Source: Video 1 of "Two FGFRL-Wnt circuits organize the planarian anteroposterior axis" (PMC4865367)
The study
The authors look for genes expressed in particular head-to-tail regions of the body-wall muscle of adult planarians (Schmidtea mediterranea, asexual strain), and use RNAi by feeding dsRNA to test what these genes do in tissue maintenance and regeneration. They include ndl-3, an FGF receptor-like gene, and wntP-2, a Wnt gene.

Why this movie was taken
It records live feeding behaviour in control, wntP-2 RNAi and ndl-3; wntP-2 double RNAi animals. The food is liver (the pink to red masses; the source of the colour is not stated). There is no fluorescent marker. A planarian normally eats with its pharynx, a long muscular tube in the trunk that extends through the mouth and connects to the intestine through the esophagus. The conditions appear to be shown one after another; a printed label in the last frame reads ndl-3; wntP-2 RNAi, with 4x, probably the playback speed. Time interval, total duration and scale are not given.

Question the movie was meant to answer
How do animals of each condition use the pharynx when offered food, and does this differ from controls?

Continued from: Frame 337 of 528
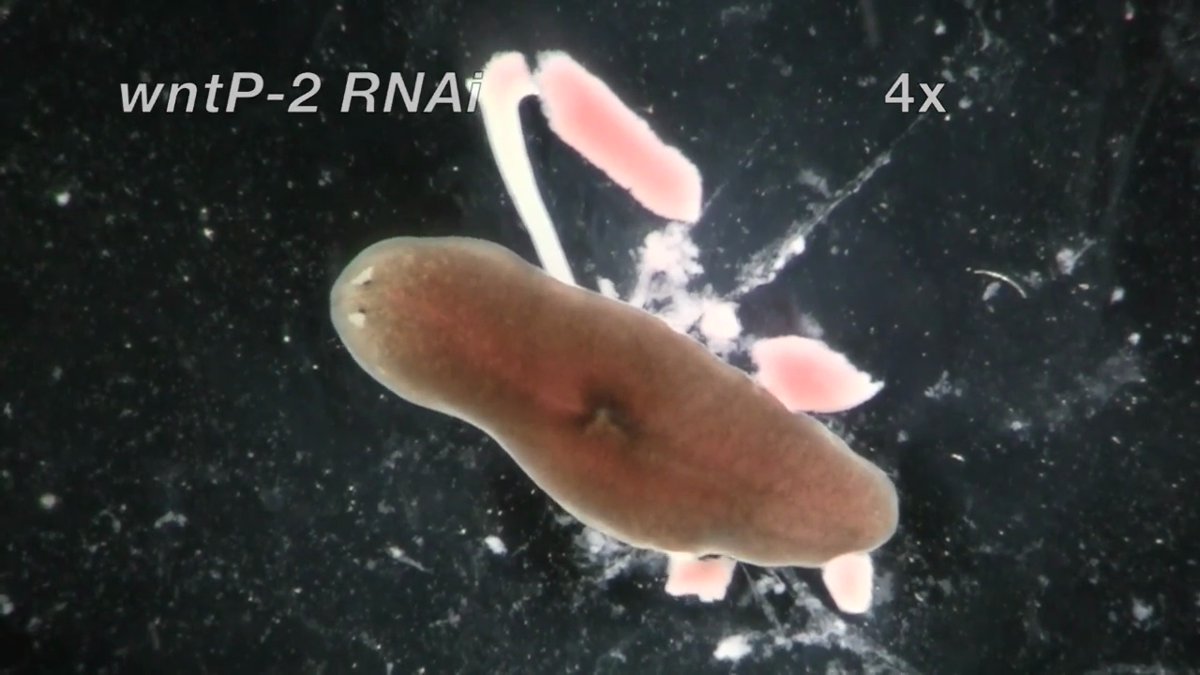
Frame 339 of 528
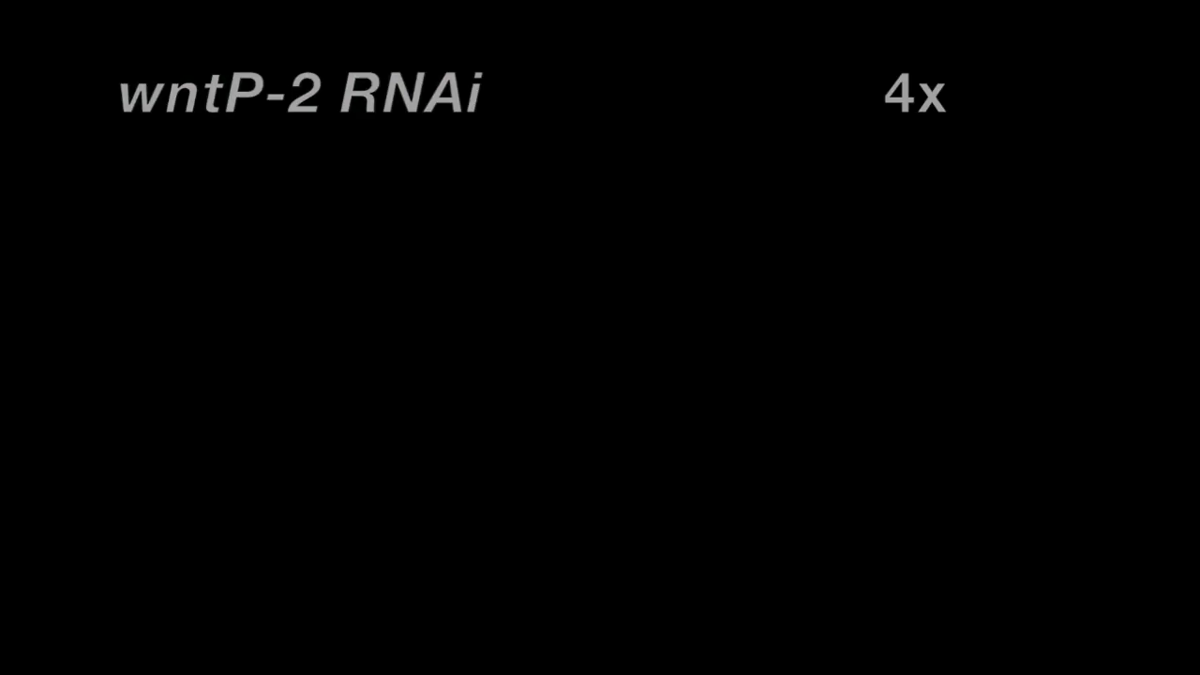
The wntP-2 RNAi clip has ended, so the worm's disappearance is an edit and tells us nothing about behaviour; it was still in feeding posture, with its forward pharynx extended and hooked at the food.

This worm leaves two working pharynges. The forward one extended, swallowed, held liver and moved independently of the head. The one at the rear left flank carried food colour toward the body and repeatedly hauled its liver in, which a passive strand would not do, although its mouth was never exposed. wntP-2 knockdown therefore did not abolish the feeding tube or its muscle control, and it left an extra one able to use them. Other work on this gene likewise found extra posterior pharynges in some wntP-2 RNAi regenerates and none in controls (PMC4865369). The cone near the tail and the liver against the right rear flank could simply be food touching the body, so they should not be counted as pharynges. Gut redness does not show which tube delivered the food.

If the double knockdown follows, the useful comparison is whether also losing ndl-3, an FGF receptor-like patterning gene, changes how many tubes form and whether they extend and grip food independently.

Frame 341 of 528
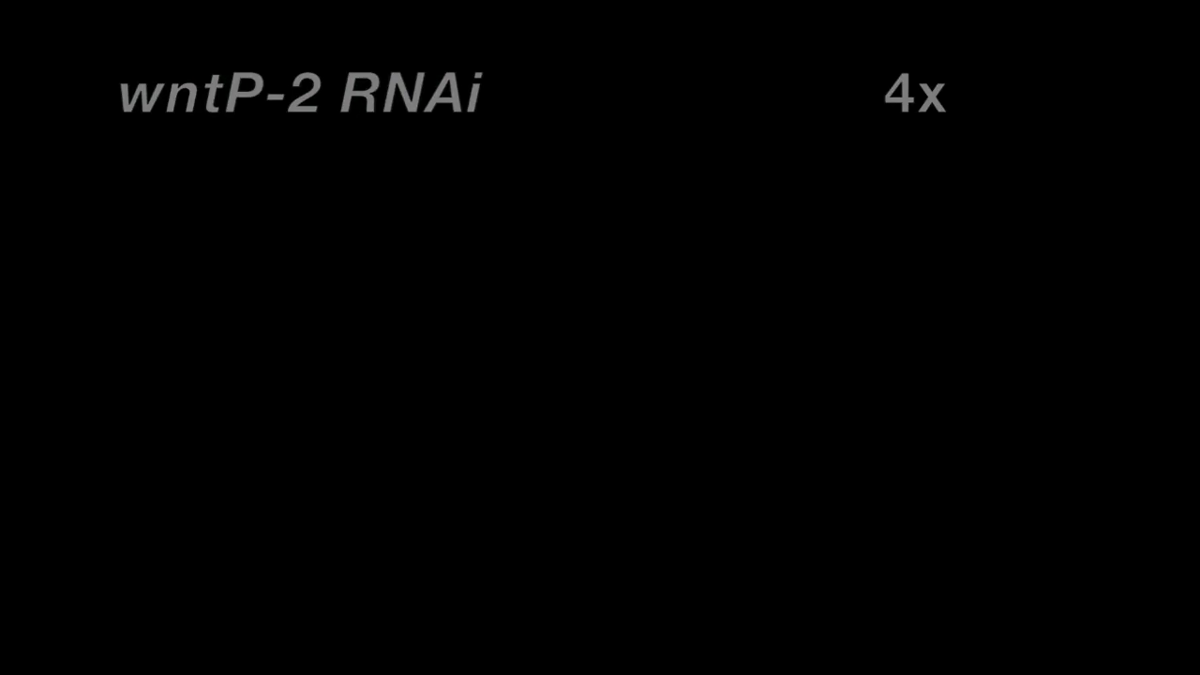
No worm is in view, only the fading wntP-2 RNAi label, so this interval adds no evidence about the pharynx, and the biological reading stays where the clip left it: two working tubes, one reaching forward and one at the rear left flank.

One limit on the coming comparison is worth noting. An RNAi worm shows the outcome of weeks of cell replacement, not patterning in action, so these clips can show whether a misplaced pharynx works but not when or from which cells it formed. For an extra tube to feed the worm, stem-cell progeny would have to build its muscle, nerves and a mouth opening, and also join it to the intestine. Extension and gripping test the muscle and nerve control, and food moving along the tube tests its peristalsis; only food followed into the gut would test that last connection.

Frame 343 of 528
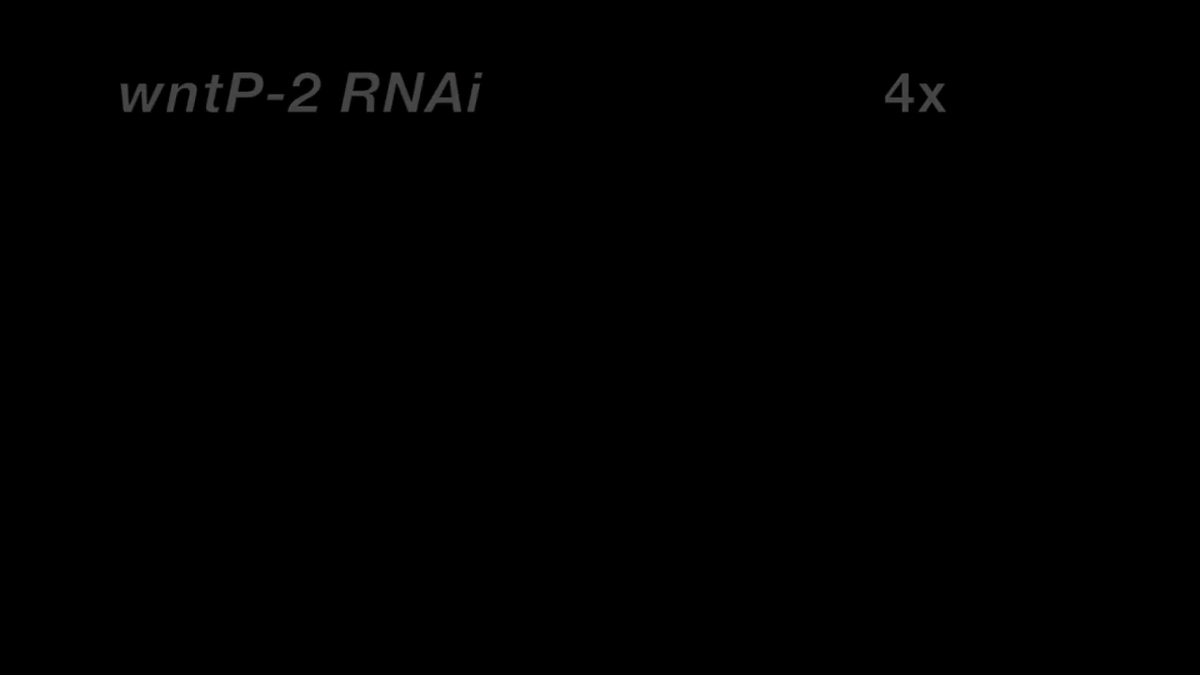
No worm is in view while the wntP-2 RNAi label goes on fading, so nothing about the pharynx or feeding can be read here. The wntP-2 RNAi result stands as before: two working pharynges, each seen carrying food toward the body, with their connection to the gut untested.

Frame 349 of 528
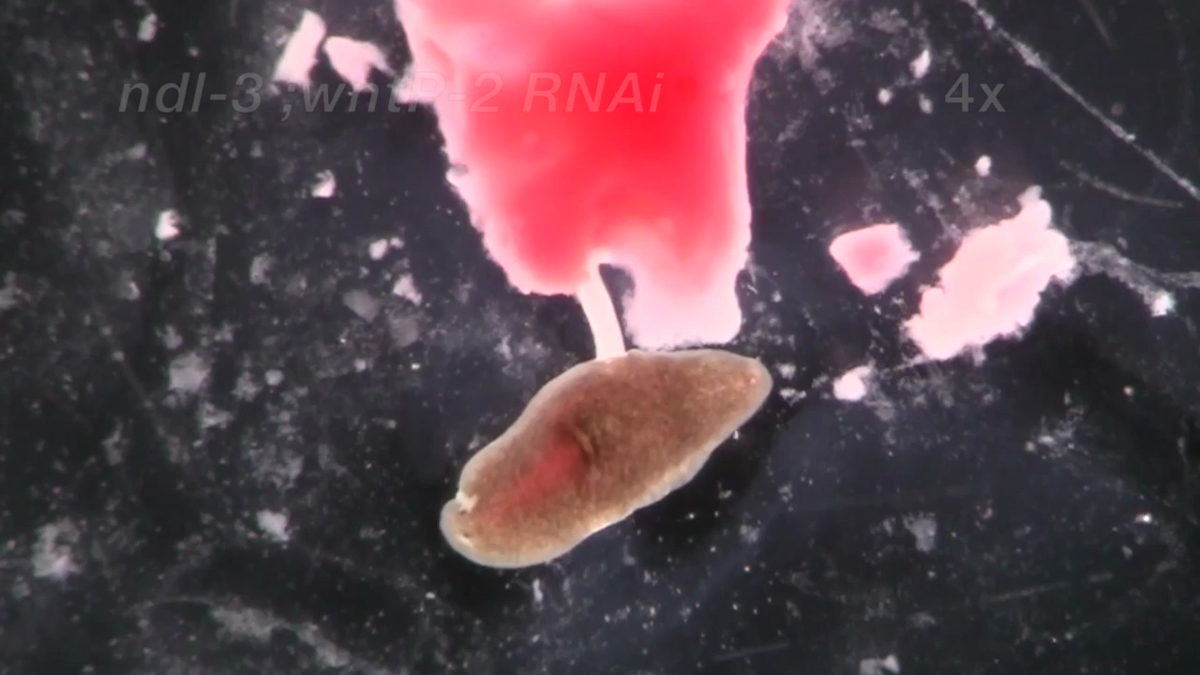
The ndl-3; wntP-2 double RNAi worm is in feeding posture, with one long, pale pharynx reaching from beneath its flank into a large mass of liver. The tube is smooth and even in width, and its tip is buried in the food. Knocking down both genes has therefore left at least one pharynx that can extend and engage a meal. Its base is hidden. It leaves the body somewhat behind the middle, if the rounded end with pale eye-like patches is the head, so it could be the original or an extra tube.

Red fills a streak along the midline of the front half, ending at a dark mid-trunk spot. This part lies clear of the liver, so the streak is probably swallowed food in the anterior gut branch. The rear half shows little red, perhaps because its gut branches have not yet filled. No second tube is exposed, and pumping cannot be judged from the clip's opening.

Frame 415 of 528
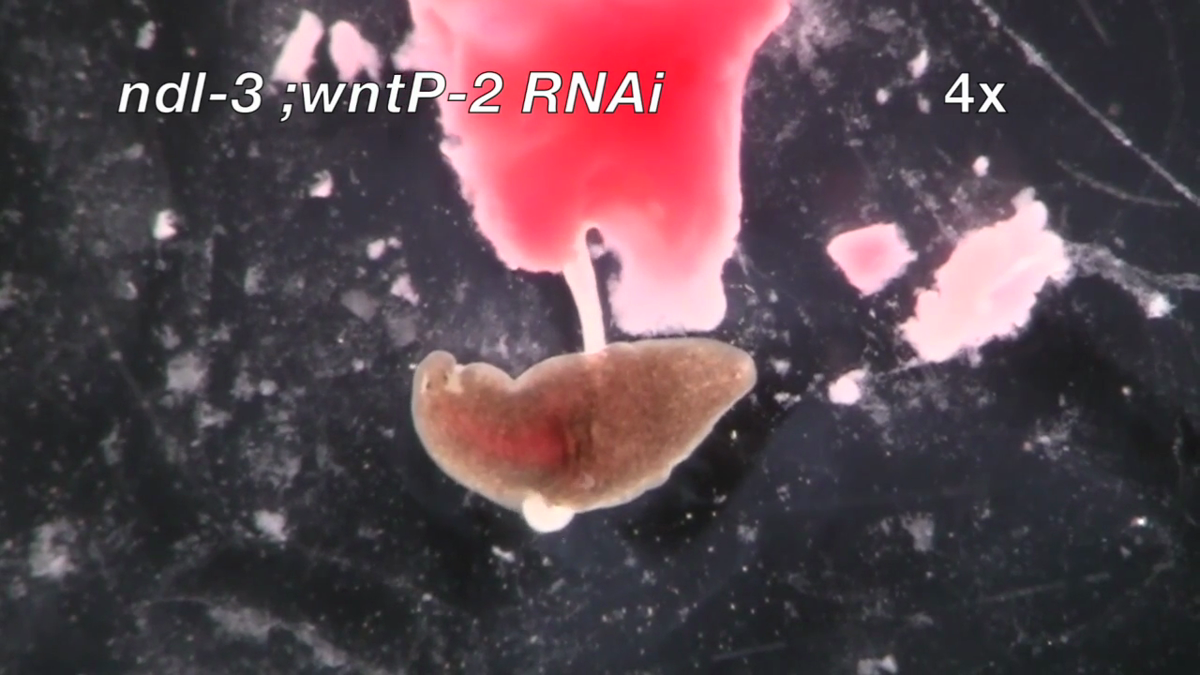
The double RNAi worm is using two pharynges at once. While the first stays inserted in the liver at the right flank, a second pale tube pushes out quickly from under the left flank, flares at its tip, then curls back and shortens more slowly to a rounded knob at the body margin. It emerges into open water, attached to no liver, so its own muscle must be driving it. Extension, opening and curling look like a search for food that finds none. The two mouths are hidden, but single tubes on opposite flanks cannot be one pharynx, which fits lost trunk patterning.

The first tube swallows. Its shaft narrows to a waist below the food, then widens and turns pinkish from the food end toward its base before paling again, as a peristaltic wave carrying liver would do. The front gut streak grows redder and larger over the same interval, its strongly coloured area by about a third while the body's outline area hardly changes, so food is reaching the anterior gut branch.

The head, now confirmed by its eyes, bends toward the worm's right and the liver; the deepening right-flank notch suggests longitudinal muscle shortening there. Body wall and both pharynges therefore move separately.

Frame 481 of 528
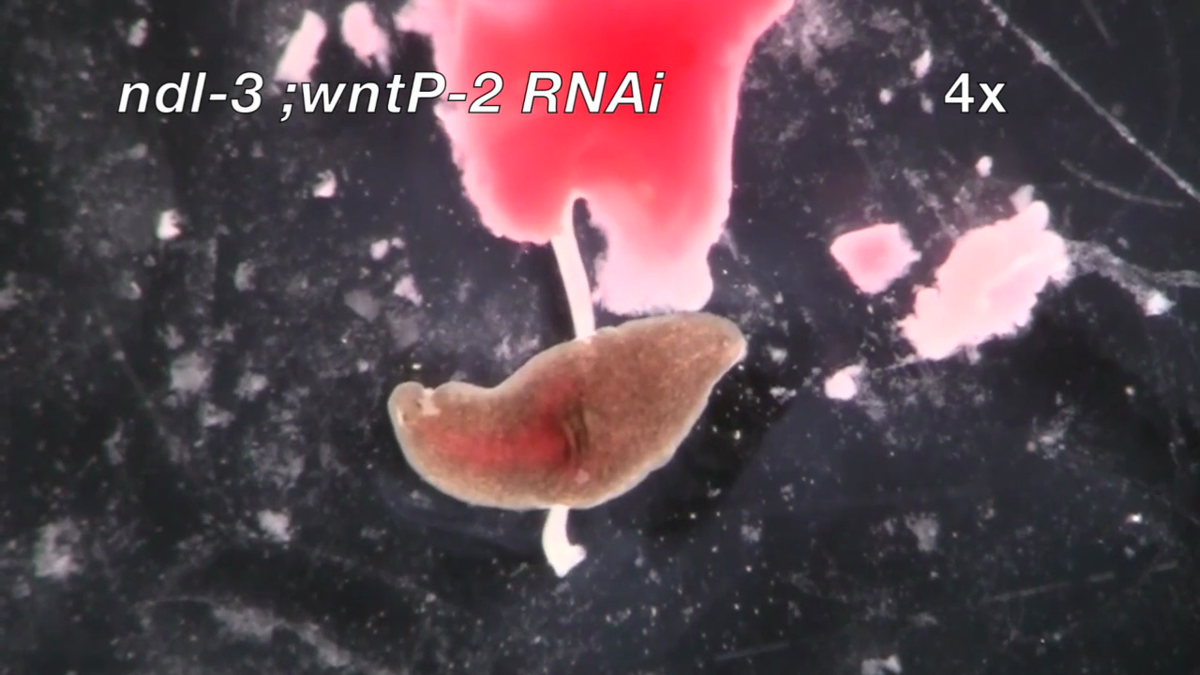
The second pharynx of the double RNAi worm searches again while the first goes on feeding. From a curled knob at the left flank it re-extends, first bent toward the head, then swings through a straight outward pose until its flared tip hooks toward the tail. It touches no liver, so its own muscle drives the sweep: circular muscle probably lengthens the tube while longitudinal muscle shortening on one side, then the other, bends it. The planarian pharynx contains its own neurons as well as muscle (PMC3985184), so local nerve control could explain why the two tubes act differently.

The first pharynx stays in the liver. Its shaft turns faintly pink once and then more clearly a second time, each tint moving from food to base, so swallowing continues in separate pulses. The gut answers: the red anterior streak enlarges by about a further fifth, and a new red lobe appears beside the dark mid-trunk spot, on the side of the feeding tube. Food is probably collecting where that tube empties into the gut. Nothing shows the second tube connecting to it.

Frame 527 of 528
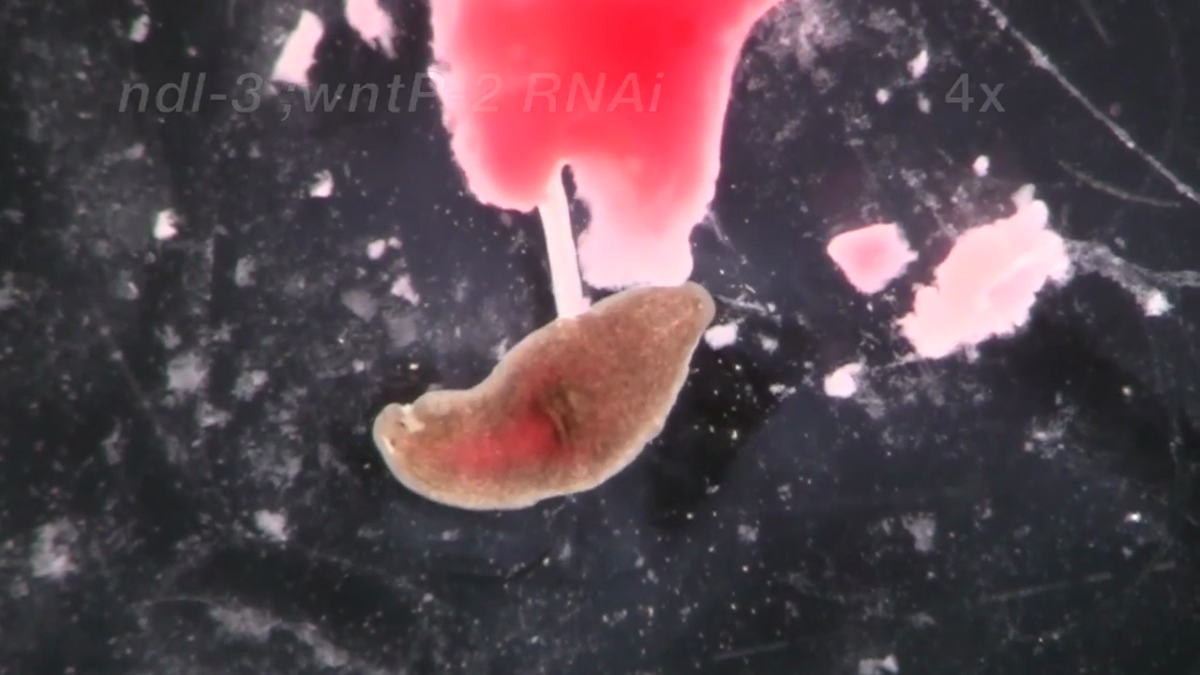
The second pharynx of the double RNAi worm ends its unsuccessful search and withdraws. It first lengthens away from the body with its tip flared, then straightens, shortens and narrows to a blunt end, and finally disappears quickly beneath the left flank. Longitudinal muscle probably shortened the tube and returned it toward its pouch, although the pouch and mouth are hidden. This free tube can therefore extend, bend, open and retract, but was never seen to reach food.

The first pharynx stays in the liver. Worm and liver shift together throughout the interval while the surrounding debris stays still, so the tube keeps a firm hold on its meal, although the worm's flank may also push on it. Red in the anterior gut does not clearly increase, and the rear half shows no filled branch.

Across the clips, the control exposed one pharynx, which released one bite and reached for another; the wntP-2 RNAi worm worked two on separate pieces of liver; and the double knockdown extended two, of which one fed. That fits duplicated trunk organs with independent muscle control, but single examples cannot show how often this occurs or what losing ndl-3 adds.

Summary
A planarian eats through a muscular pharynx, normally one, extended from a mid-trunk belly mouth. Body-wall muscle bends the animal and also expresses regional signals, including wntP-2 in other work (PMC4101538), that guide where stem-cell progeny build organs.

The control (frames 1–149) had one pharynx extended from its right flank onto a liver lobe. Its tip flared and let go (about 106–130), then the tube shortened and bent forward to the main liver mass (134–141), while the head swung around a nearly fixed trunk. Food colour in the tail, clear of the liver, indicates filled posterior gut branches.

The wntP-2 RNAi worm (161–337) kept a forward pharynx on food; faint food colour moved down it twice (about 160–205) and its tip then flared around a plug of liver. A second tube at the rear left flank carried two pulses of food colour toward the body (about 244–266), tore its liver from debris and repeatedly hauled it in (to 337).

The double RNAi worm (349–527) held one pharynx in liver throughout. A second emerged from the opposite flank at about 363; it swept and flared without reaching food, then retracted by 524. Pulses of food colour moved down the feeding tube (clearest at 390–412 and 452–468), and the red area of the gut grew by roughly 60% by 481. Elapsed times are unknown; both RNAi clips are marked 4x.

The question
The movie answers well for what single worms do. The control used one visible pharynx, which gripped, released and re-aimed. The wntP-2 RNAi worm used two, each gripping its own liver and passing food toward the body. The double RNAi worm also used two, one swallowing and the other searching without success. RNAi animals therefore differ from the control in pharynx number, yet each tube keeps its muscular behaviour. In other work on regenerating fragments, extra pharynges were found in 0 of 46 controls, 8 of 33 wntP-2 RNAi and 24 of 40 wntP-2; ndl-3 RNAi animals (PMC4865369). This movie, with one or two worms per condition, cannot show frequency or ndl-3's contribution, and with bases and mouths hidden it cannot show which tube is original or whether the extra one empties into the gut.

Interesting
1. The double RNAi worm's two pharynges behaved differently at the same time: one stayed inserted while the other searched and withdrew. In the wntP-2 RNAi worm both fed. Each tube may have its own local nerve control and food sensing. I am sure of the behaviour, unsure of the mechanism. Test: offer liver to the free tube alone, and compare isolated tubes and their innervation.

2. As the double RNAi worm swallowed, food colour built up in the front half and in a lobe beside the dark mid-trunk spot, on the feeding tube's side, whereas control tails were already filled. Posterior branches may be unconnected or altered, or simply not yet filled; feeding time and body pigment also differ. Low confidence. Test: feed each tube differently dyed liver, follow filling over time, and stain gut and pharynx markers.

3. Both RNAi worms carry a dark mid-trunk patch, and the control shows a dark area at its trunk crease too, while all three have a pharynx extended. An emptied pharynx pouch could explain it without any patterning defect, though the control's may be only a fold. Moderately sure the patch belongs to the body, unsure what it is. Test: image the same worms before and during feeding, then section the patch.

